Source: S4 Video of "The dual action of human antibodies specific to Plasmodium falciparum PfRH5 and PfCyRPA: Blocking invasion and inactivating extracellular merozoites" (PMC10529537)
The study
The authors film live blood-stage Plasmodium falciparum (clonal 3D7 line) with human red blood cells (erythrocytes), in the presence of monoclonal antibodies to two parasite proteins, PfRH5 and PfCyRPA. Both belong to a complex the parasite needs to enter red cells. Timing and behaviour are compared with a control antibody against Ebola virus (EBL 040).

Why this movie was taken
It is the example for Cy.009 IgG at 60 µg/mL, the lower of two doses filmed. Cy.009 binds PfCyRPA and has chicken variable regions on a human IgG1 constant region. A schizont, the mature parasite stage that releases merozoites, is filmed among erythrocytes. Single greyscale panel, 321 by 321 pixels; no fluorescent marker is mentioned. The printed clock runs from about -3 s to 9 min 59 s. Playback is 10x live speed. No scale bar is visible in the frames seen.

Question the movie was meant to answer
With this antibody dose present, how do the merozoites behave towards erythrocytes, and does their shape or movement change over time?

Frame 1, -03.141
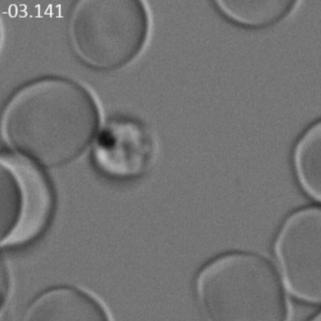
The schizont is in its last seconds before egress, with its daughter merozoites still packed inside the spent host cell. It is rounded and compact, clearly smaller than the erythrocytes around it, and its lumpy interior surrounds one dense, dark body: haemozoin, the crystallised waste of haemoglobin digestion. No free merozoites are visible. The negative clock suggests that zero marks rupture.

Normally, released merozoites have only minutes to find a new cell. From other work, they attach and strongly deform the erythrocyte, then the PfRH5-PfCyRPA-PfRIPR complex engages basigin through PfRH5. The AMA1-RON2 junction follows, and the parasite's actomyosin motor drives it inside within tens of seconds. The invaded erythrocyte often then turns spiky (echinocytosis) before recovering.

Cy.009 binds PfCyRPA, so it probes the step between deformation and junction formation. If it blocks only there, merozoites should still egress, attach and deform erythrocytes, but fail to enter. The antibody could also act earlier, for example by cross-linking merozoites, so their grouping and shape matter too.

The potential targets are ready: one erythrocyte touches the schizont and several others lie nearby, their outlines smooth, with no spikes or local indentation by a merozoite.

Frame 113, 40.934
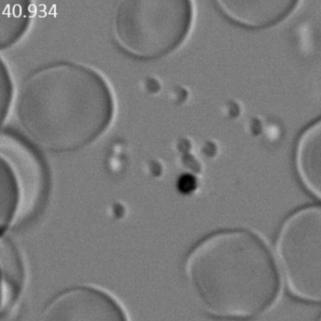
The schizont has ruptured and freed its merozoites. The first merozoite is outside at 0.4 s and the rest burst out by 1.6 s, so the clock's zero does mark rupture; by 3 s the smooth host outline is gone and merozoites are scattering around the exposed haemozoin. From other work, parasite proteases weaken the enclosing membranes, and pressure with membrane recoil throws merozoites outward. The fast early spread fits such a burst. Later movement is slower, and the haemozoin drifts too, so it is probably mostly diffusion and flow, with some merozoites settling toward the focal plane.

At 41 s roughly a dozen merozoites are visible, mostly single and compact. A few touch or overlap near the haemozoin and in pairs elsewhere, but there is no large clump. Cy.009 therefore did not prevent dispersal here, although limited cross-linking remains possible.

No merozoite is clearly attached to an erythrocyte, and no erythrocyte shows merozoite-associated indentation or spikes. Without contact, the PfCyRPA-dependent step has not yet been tested, so the absence of invasion cannot be credited to the antibody.

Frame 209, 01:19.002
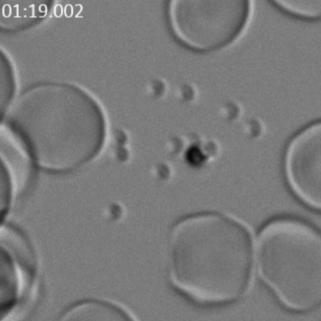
The merozoites have settled and nearly stopped moving, so most are probably stuck to the dish floor. A free particle their size should diffuse several micrometres in 38 s, yet most shift by less than their own width while the haemozoin and erythrocytes drift past. This weakens the earlier idea that diffusion and flow still dominate merozoite movement. The out-of-focus pair came into focus by 48 s, as expected for settling, and its members stay side by side. Cross-linking could hold them, but so could adhesion to the floor.

The erythrocyte next to that pair drifts very close at about 1:00-1:07, then separates a little without wrapping or denting, so no productive attachment is visible. Two neighbouring erythrocytes become more angular or indented where no merozoite sits, probably through tilting or contact with each other. About eleven merozoites remain compact and outside cells. Immobility limits encounters, so the lack of invasion still cannot be assigned to PfCyRPA blockade.

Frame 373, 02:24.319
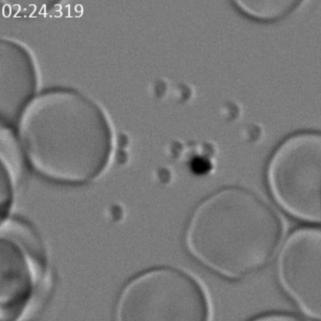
The first sustained encounter gives no sign of productive attachment. The erythrocyte beside the merozoite pair drifts up against it, appearing to touch by about 2:03 and remaining there at 2:24. Its membrane does not wrap or dent around either merozoite, although focus cannot distinguish a light touch from a very narrow gap. Because strong deformation normally precedes the PfRH5-PfCyRPA step, a block at that step alone would not explain this. The pair may be glued to the floor, poorly oriented or cross-linked.

All eleven merozoites remain outside cells, compact and nearly stationary, while the haemozoin jostles back and forth beside three of them without dragging them along, supporting adhesion to the floor.

The angular erythrocyte keeps shifting corners on its free sides with no merozoite touching it, so mutual contact alone no longer explains that shape; rotation or mild pre-existing crenation is likelier than a post-invasion response.

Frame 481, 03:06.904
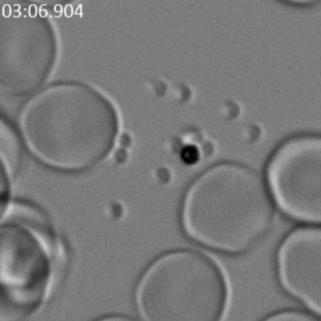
The first prolonged encounter, now about a minute long, still has not become an invasion. The erythrocyte beside the merozoite pair slides along it, apparently still touching, but its membrane stays smooth, with neither wrapping nor spikes. It therefore moves past the pair rather than being held firmly. By 2:45 the nearer-edge merozoite has pivoted outward slightly while its partner holds position, probably a passive nudge. Cy.009 could still block a later step, but without deformation this encounter offers no clear test of it.

Adhesion to the floor is not uniform. One merozoite of the upper, separate twosome swings about and returns, roughly 1 µm in total, suggesting a flexible tether, while most others stay fixed. The haemozoin moves off and back over its three neighbours without carrying them away.

The angular erythrocyte drifts toward this cluster and looks rounder, favouring rotation or mild pre-existing crenation over an invasion response. All eleven merozoites appear to remain outside and compact.

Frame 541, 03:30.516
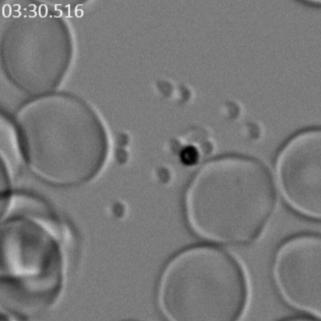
The first long encounter ends in release: the erythrocyte beside the merozoite pair drifts away, opens a gap by about 3:18, swings back close, and is clearly separate at 3:30. No membrane strand or dent links it to either merozoite, and it shows no spikes, so any contact was weak and reversible. The merozoite pushed outward earlier settles back toward its partner's line, which supports a passive nudge on an elastic floor attachment. Release without deformation is again not what a block confined to the PfCyRPA step predicts.

A second possible encounter begins as the angular erythrocyte rocks toward and away from the haemozoin cluster, ending against or very near its closest merozoite, which barely moves. No wrapping is visible there. The erythrocyte's corner has sharpened again on the side away from the parasites, so its rounder look was temporary and still does not point to an invasion response.

All eleven merozoites remain outside and compact; one of the upper twosome still wobbles, as expected for a loose tether.

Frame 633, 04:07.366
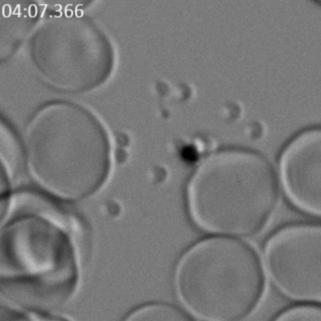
One merozoite of the upper twosome begins to put out a process. A faint speck lies at its lower edge by about 3:50, becomes a dark knob touching the body at 3:56, and then moves steadily away to roughly 2.2 µm from the body's centre at 4:07, with a faint thread between them. Because it starts at the merozoite's edge and lengthens from there, an outgrowth or a drawn-out strand of its membrane is likelier than drifting egress debris. No erythrocyte touches this merozoite, so contact with a host cell is not pulling the strand out.

The second encounter becomes a genuine press against the haemozoin cluster, but no attachment or entry is visible. The angular erythrocyte advances until about 3:48, its upper margin reaching the merozoite on the near side, then backs off slightly and stays against or close to the cluster. Its membrane flattens and its corners shift, without clear wrapping, spikes or a parasite inside; flexing or rotation of an already angular cell explains this best. The cluster's components tilt and overlap, so its three presumed merozoites can no longer be counted securely, and the faint ring-like one could be residual schizont membrane.

The erythrocyte that left the merozoite pair drifts back to them by 4:07, again without denting. The other merozoites outside the cluster remain compact and nearly fixed.

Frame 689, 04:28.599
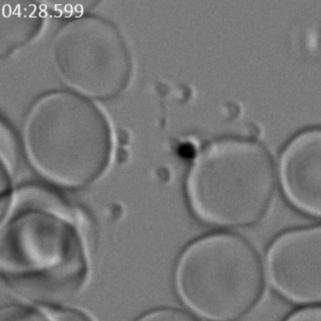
The upper-twosome merozoite keeps extending its process. A thin thread, clear by 4:10, joins its body to the dark terminal knob, and the distance from body centre to knob grows from about 2.4 µm at 4:09 to about 3 µm by 4:25, then levels off. Extension was therefore quick, most of it within half a minute of the knob's first appearance, and it comes from a merozoite that touches no host cell. The body is also fainter, through focus or because material or volume is moving into the process. A limb like those put out by young ring-stage parasites is possible, as is passive membrane drawn out from a failing cell; the frames do not yet separate these or tie them to Cy.009.

The angular erythrocyte advances again, keeping contact or overlap with the haemozoin cluster while its opposite shoulder reaches another merozoite. That merozoite barely moves, and no membrane wraps it; the erythrocyte's corners sharpen, but it was already angular. The merozoite pair also stays beside its smooth erythrocyte. Repeated contacts still yield no visible entry, so poor attachment remains as plausible as a later PfCyRPA block.

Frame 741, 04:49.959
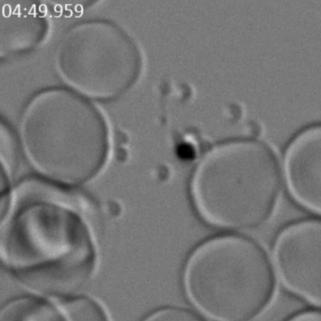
The second erythrocyte encounter also loosens without invasion. The angular erythrocyte stays pressed against the haemozoin cluster until about 4:42, then withdraws by 4:46 and remains close at 4:49. The near-side merozoite is visible again at the erythrocyte's edge rather than inside it, and the membrane draws away without a dent or spikes. The erythrocyte also looks rounder as it leaves, so its angular shape does not follow parasite contact in any consistent way. It still touches or nearly touches the other merozoite at its upper shoulder, which again hardly moves.

The upper-twosome merozoite holds its process for the whole interval, still ending in the small dark knob. The tip now lies slightly closer, at roughly 2.7 µm, so extension has paused; slack or tilt would explain the small change. A process that outlasts its growth and keeps its position is probably anchored at the tip.

The stacked erythrocytes edge toward the lone merozoite beside them, without visible wrapping. Weak attachment remains as plausible as a block at PfCyRPA.

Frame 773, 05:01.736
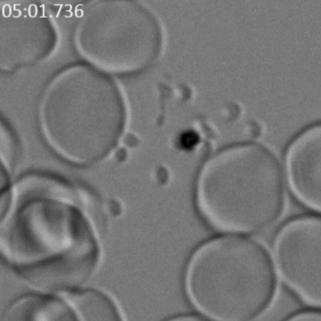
The erythrocyte beside the merozoite pair now makes the firmest contact so far, but still no entry is visible. It drifts about 2.5 µm up and toward the pair, mostly by 4:58, and pushes the upper merozoite outward by nearly 1 µm while the lower one holds its place at the membrane. The erythrocyte margin straightens slightly beside them but does not wrap either parasite. This looks more like a drifting cell loading elastic floor attachments than merozoites actively deforming it. The same merozoite pivoted earlier, which supports a weak tether. It now also looks broader and fainter than its partner, which could be tilt or the start of a shape change.

The merozoite with the process is losing the outline of its body from about 4:57, while the process itself stays about 2.7 µm long and keeps its terminal knob. The parasite is probably flattening or moving material outward rather than simply trailing a thread.

The lone merozoite below the haemozoin appears more elongated at the end, which could be an early shape change or simple tilting. The angular erythrocyte has pulled slightly away from its upper merozoite, again leaving it outside.

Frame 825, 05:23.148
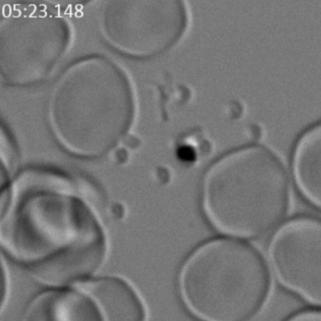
The merozoite with the process is turning into a branched cell. Its round body gives way to a side arm by about 5:12 and to arms splayed from one stem by about 5:20, while the first process stays as the stem with its dark tip. In other work, newly invaded merozoites change within minutes into limbed, amoeboid ring-stage parasites, using factors the merozoite already carries (PMC12116788). This cell is outside any erythrocyte, so it may be starting ring differentiation without a host; companion movies of this study with related antibodies call such cells pseudo-rings. Degeneration could also reshape a spent parasite, and one cell cannot be attributed to Cy.009.

The erythrocyte beside the merozoite pair drifts about 1 µm away, freeing the lower merozoite while the upper one stays at its margin. Neither is wrapped, so that firm contact was also reversible.

The angular erythrocyte clears the haemozoin cluster, yet one corner repeatedly points at the merozoite on its upper shoulder. Weak adhesion could pull the membrane into such a peak, but the corner flattens and re-forms, so rocking of an already angular cell also explains it. The lone merozoite below the haemozoin stays slightly elongated without further change, and I see no entry or spikes.

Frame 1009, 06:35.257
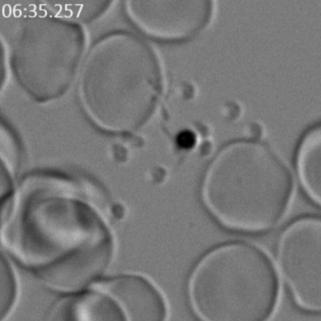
The first transforming merozoite is now fully branched, a stem with two or more thin arms. It is clearly Y-shaped by 5:34, its arms spread further, and from 6:23 a finer strand runs between it and the haemozoin. Growth of several arms from one stem fits ring-like differentiation outside a host cell better than simple collapse, though a dying cell cannot be excluded. A faint tail also appears beside the haemozoin from about 6:11, either residual schizont membrane or part of a merozoite hidden there.

The merozoite pair is changing too. The lower member becomes pale-centred by 5:52 and irregular from about 6:08; the upper one, broad and faint, reaches the smooth erythrocyte's margin by a short dark extension at 6:31. Most others stay compact, so the change is not synchronous.

The stacked erythrocytes reach their lone merozoite: the stack's outer margin drifts against it by about 5:40 and stays at or near it, with no wrapping. The smooth erythrocyte drifts from the pair over the branched parasite by 6:35 without spiking.

The angular erythrocyte still touches its upper merozoite while its corners shift. Another erythrocyte with no visible merozoite contact becomes just as pointed, so such corners are not evidence of parasite attack. I see no entry.

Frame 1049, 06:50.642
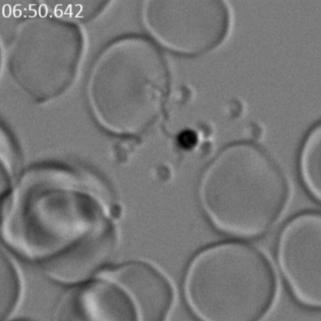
The lone merozoite beside the stacked erythrocytes is pressed more closely by its host cell but shows no sign of invading. The stack, against it for about a minute already, slides farther over its edge by 6:45-6:50, while the merozoite itself barely moves. The erythrocyte margin does not clearly wrap it, and the bright spot between them could be refraction where edges overlap, so I would not read it as a junction. As before, the erythrocyte's drift makes the contact.

The smooth erythrocyte slides almost 1 µm farther over the branched parasite. The stem holds its place and keeps its strand toward the haemozoin, so it is probably anchored to the floor, and the cell passes without spikes.

The upper merozoite of the pair looks fainter and breaks up into separate dark spots against that cell's lower margin. This may be a second merozoite changing shape, though overlap and focus could explain it. The angular erythrocyte leaves its upper merozoite by 6:43, then drifts back close without holding it.

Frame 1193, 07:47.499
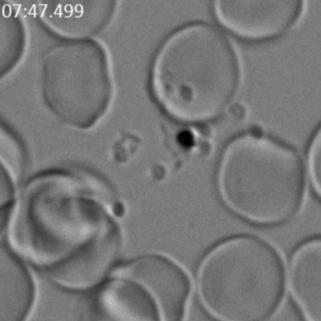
A second merozoite has clearly transformed. The upper member of the pair is now an irregular loop with short arms, and it stays that way after the smooth erythrocyte clears it by about 7:09, so overlap no longer explains the change. Its partner is irregular but more compact. The first transformed parasite, seen through the erythrocyte lying over it, has opened from a fork into a frame-like loop by about 7:25. Both forms resemble ring-stage differentiation outside a host cell, the pseudo-rings of the companion movies; degeneration remains possible without a viability marker. A strand with a small terminal body also runs from near the haemozoin toward the lone merozoite.

The smooth erythrocyte slides over that loop and then over the compact merozoite beside it. By 7:25 this merozoite lies inside the cell's outline, but it has hardly moved from its original position, so it has been overlapped rather than internalised. The same cell reaches a further merozoite from about 7:34, and its margin tapers toward that parasite without covering it, so slight sticking is possible.

The angular erythrocyte drifts back against its upper merozoite by 7:19 and stays there. The stacked cells also keep touching theirs. Neither contact shows clear wrapping, entry or spikes, so weak attachment and a PfCyRPA block both remain possible.

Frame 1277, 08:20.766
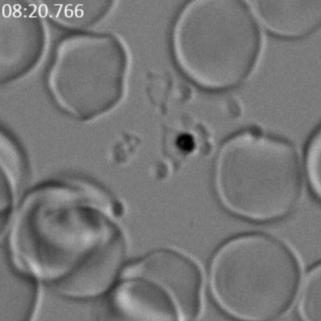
The overlapped merozoite is exposed again, confirming that it never entered. The smooth erythrocyte's margin crosses it at about 8:06-8:12 and is almost clear of it by 8:20, leaving the parasite outside at its earlier position. Its membrane departs without spikes or a visible dent, so this was another passive passage.

The first transformed parasite also re-emerges, still in place, as an open loop of thin arms roughly 2 by 3 µm, much larger than the compact merozoite it came from. Enlargement with a stable shape fits ring-like differentiation and spreading on the floor better than disintegration. The upper member of the pair keeps its loop too.

The further merozoite at the smooth cell's lower margin stays against it until about 8:15, then separates and looks elongated; an early shape change or tilt could explain that.

The angular erythrocyte shifts beneath its upper merozoite and is against it again by 8:20. Its margin bends there without clear wrapping, so weak adhesion is possible. The stack slips slightly past its fixed merozoite, still touching. I see no entry, while the parasite-free pointed erythrocyte keeps changing corners, so those shapes remain poor evidence of attack.

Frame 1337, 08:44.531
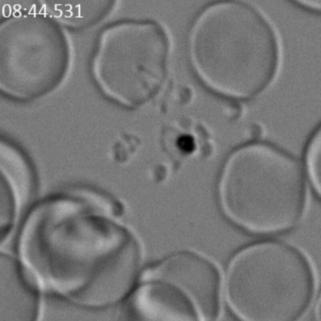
The parasite-free pointed erythrocyte now collides with the loop-shaped parasite. It drifts across, meets the nearer arm at about 8:29-8:32, and slides over it by 8:37. At first contact its margin is briefly drawn to a point, but no lasting dent or spikes follow. The arms stay visible inside the cell's outline, spread slightly toward it, while the stem holds its place. This is another passive overlap of a flexible, anchored parasite, not entry.

The angular erythrocyte backs about 1 µm away from its upper merozoite, mostly by 8:25. The merozoite stays put, and the gap is so narrow that a short tether or remaining contact is possible; the membrane still does not wrap it. The smooth erythrocyte drifts against the elongated merozoite below it from about 8:29, and from about 8:40 its margin comes to a slight point there, which could be weak sticking. The stack also slides farther past its fixed merozoite.

Host cells thus keep making contact by drifting, without the strong deformation expected before the PfCyRPA-dependent step. In other work, merozoites with PfRH5 blocked still deformed erythrocytes vigorously (PMC4344246). The two transformed parasites do not return to a compact form, so the shape change looks one-way over these minutes, as expected for differentiation or for damage.

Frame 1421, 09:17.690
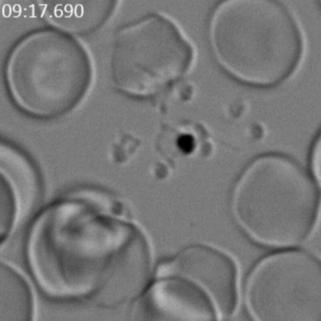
Two more host-cell contacts end without invasion. The smooth erythrocyte stays against the elongated merozoite until about 9:01, then drifts off, leaving it outside. The exposed parasite is faint and irregular, so tilt or overlap alone is now a weaker explanation, and it may be a third to begin the change. The angular erythrocyte also clears its upper merozoite, with no dent, spike or visible tether as the gap widens.

A fine, straight strand about 2.5-3 µm long becomes discernible by about 9:03, running outward from the merozoites beside the haemozoin. It could be another outgrowth, a drawn-out membrane, or an older filament brought into focus. Processes and shape change thus appear at several separate sites, including parasites far from any erythrocyte, which points to a programme or response within the merozoites rather than pulling by host cells.

The pointed erythrocyte still overlaps the loop-shaped parasite and brushes the compact merozoite beside it around 9:01-9:07. Its lower margin looks puckered over the arms, so weak sticking is possible, but overlap could also explain it. The stack slides past its fixed merozoite without entry. One movie cannot show whether Cy.009 sets off the change.

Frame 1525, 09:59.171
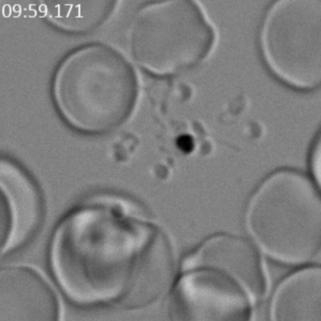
By ten minutes, still no invasion is visible, and several merozoites have instead transformed outside host cells. The pointed erythrocyte slides off the loop-shaped parasite by about 9:52, leaving its thin arms spread and its base in place. The cell's puckered margin smooths out, so any sticking there was weak and reversible.

The elongated merozoite puts out a faint, looped side lobe by about 9:35, which enlarges to the end and makes it a likely third transforming parasite. The ring beside the haemozoin looks broken and beaded at the end, perhaps fragmenting membrane or a focus change. Several merozoites remain compact.

The stack drifts roughly 2 µm over its lone merozoite, which becomes a dark body inside the stack's outline from about 9:52. It barely moves from its earlier position, so passive overlap is likelier than entry, though the movie ends before it is uncovered.

The absence of strong deformation leaves poor attachment as plausible as PfCyRPA blockade. The branched and looped forms best match pseudo-rings, merozoites that probably begin ring-stage differentiation without a host. In the study's control-antibody example, merozoites that had not invaded stayed compact to ten minutes, so the change is not simply what every uninvaded merozoite does, but one movie each cannot prove that Cy.009 causes it.

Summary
A *P. falciparum* schizont ends its cycle by rupturing and releasing merozoites, which normally must attach to, deform and enter an erythrocyte within minutes. Here egress took place at 0.4-1.6 s, leaving about eleven or twelve visible merozoites around the haemozoin. They dispersed without a large clump, and by 1:19 most were nearly stationary, probably stuck to the dish floor. Erythrocytes then drifted into them: against the merozoite pair from about 2:03, the haemozoin cluster from about 3:48, and the lone merozoite from about 5:40. No contact produced clear wrapping, post-contact spikes or entry. A merozoite inside an erythrocyte's outline by 7:25 was uncovered, still outside, by about 8:20.

From about 3:50 some merozoites changed shape outside any host cell. One grew a process roughly 3 µm long in about 35 s, branched at 5:12-5:34 and opened into a loop by 7:25; the upper member of the pair was a loop with short arms by 7:11; a third put out a looped lobe by 9:35. Others stayed compact to the end. These forms best match pseudo-rings: merozoites that probably start ring-stage differentiation without invading.

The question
Largely answered for this one schizont. With Cy.009 at 60 µg/mL, merozoites egressed and met erythrocytes repeatedly, but none visibly deformed or entered one. Contact came from drifting cells and was mostly reversible. One case stays open: the merozoite under the erythrocyte stack from 9:52, probably only overlapped. Movement fell early (by 1:19). Shape changed later and at different times: first outgrowth 3:50, others from about 5:50 to 9:35.

Companion movies help. In the EBL 040 control example an invasion occurs, and uninvaded merozoites also stop moving but stay compact to ten minutes, so arrest is not specific to Cy.009 while the shape change may be. Branched pseudo-rings also form with the PfRH5 antibody R5.004. Cy.009 at 200 µg/mL gives pseudo-rings and one invasion. Most uninvaded merozoites with Cy.007, also tested in this study, stay unchanged. Each is one example. The movie cannot show that Cy.009 caused the outcome, nor that it acted at the PfCyRPA step, because strong deformation was never seen. That needs many schizonts scored against EBL 040.

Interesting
1. Merozoites become branched and looped while neighbours stay compact. After invasion, merozoites normally turn amoeboid within minutes using factors they already carry (PMC12116788), so the programme may be set off without a host, perhaps by antibody binding. I am confident of the change, fairly confident of the pseudo-ring identity, and unsure of the trigger; degeneration is not excluded. Label membrane, rhoptries and viability, and compare intact IgG with Fab and with entry blocked by another route.

2. Merozoites stop within about 80 s while the haemozoin and erythrocytes keep drifting. The control merozoites do the same, so settling and floor adhesion are likelier than antibody cross-linking. This limits encounters. Test passivated dishes and gentle flow.

3. Minute-long contacts cause no clear deformation, although merozoites blocked at PfRH5 still deform erythrocytes vigorously in other work (PMC4344246). These merozoites may be stuck in a poor orientation, spent, or affected earlier. I am moderately sure, since focus hides small dents and margins sometimes came to a slight point at a parasite (7:34, 8:40). An erythrocyte without visible merozoite contact also became pointed (6:35), so shape alone misleads. Score deformation blind, using membrane dye and fast three-dimensional imaging, with and without Cy.009.

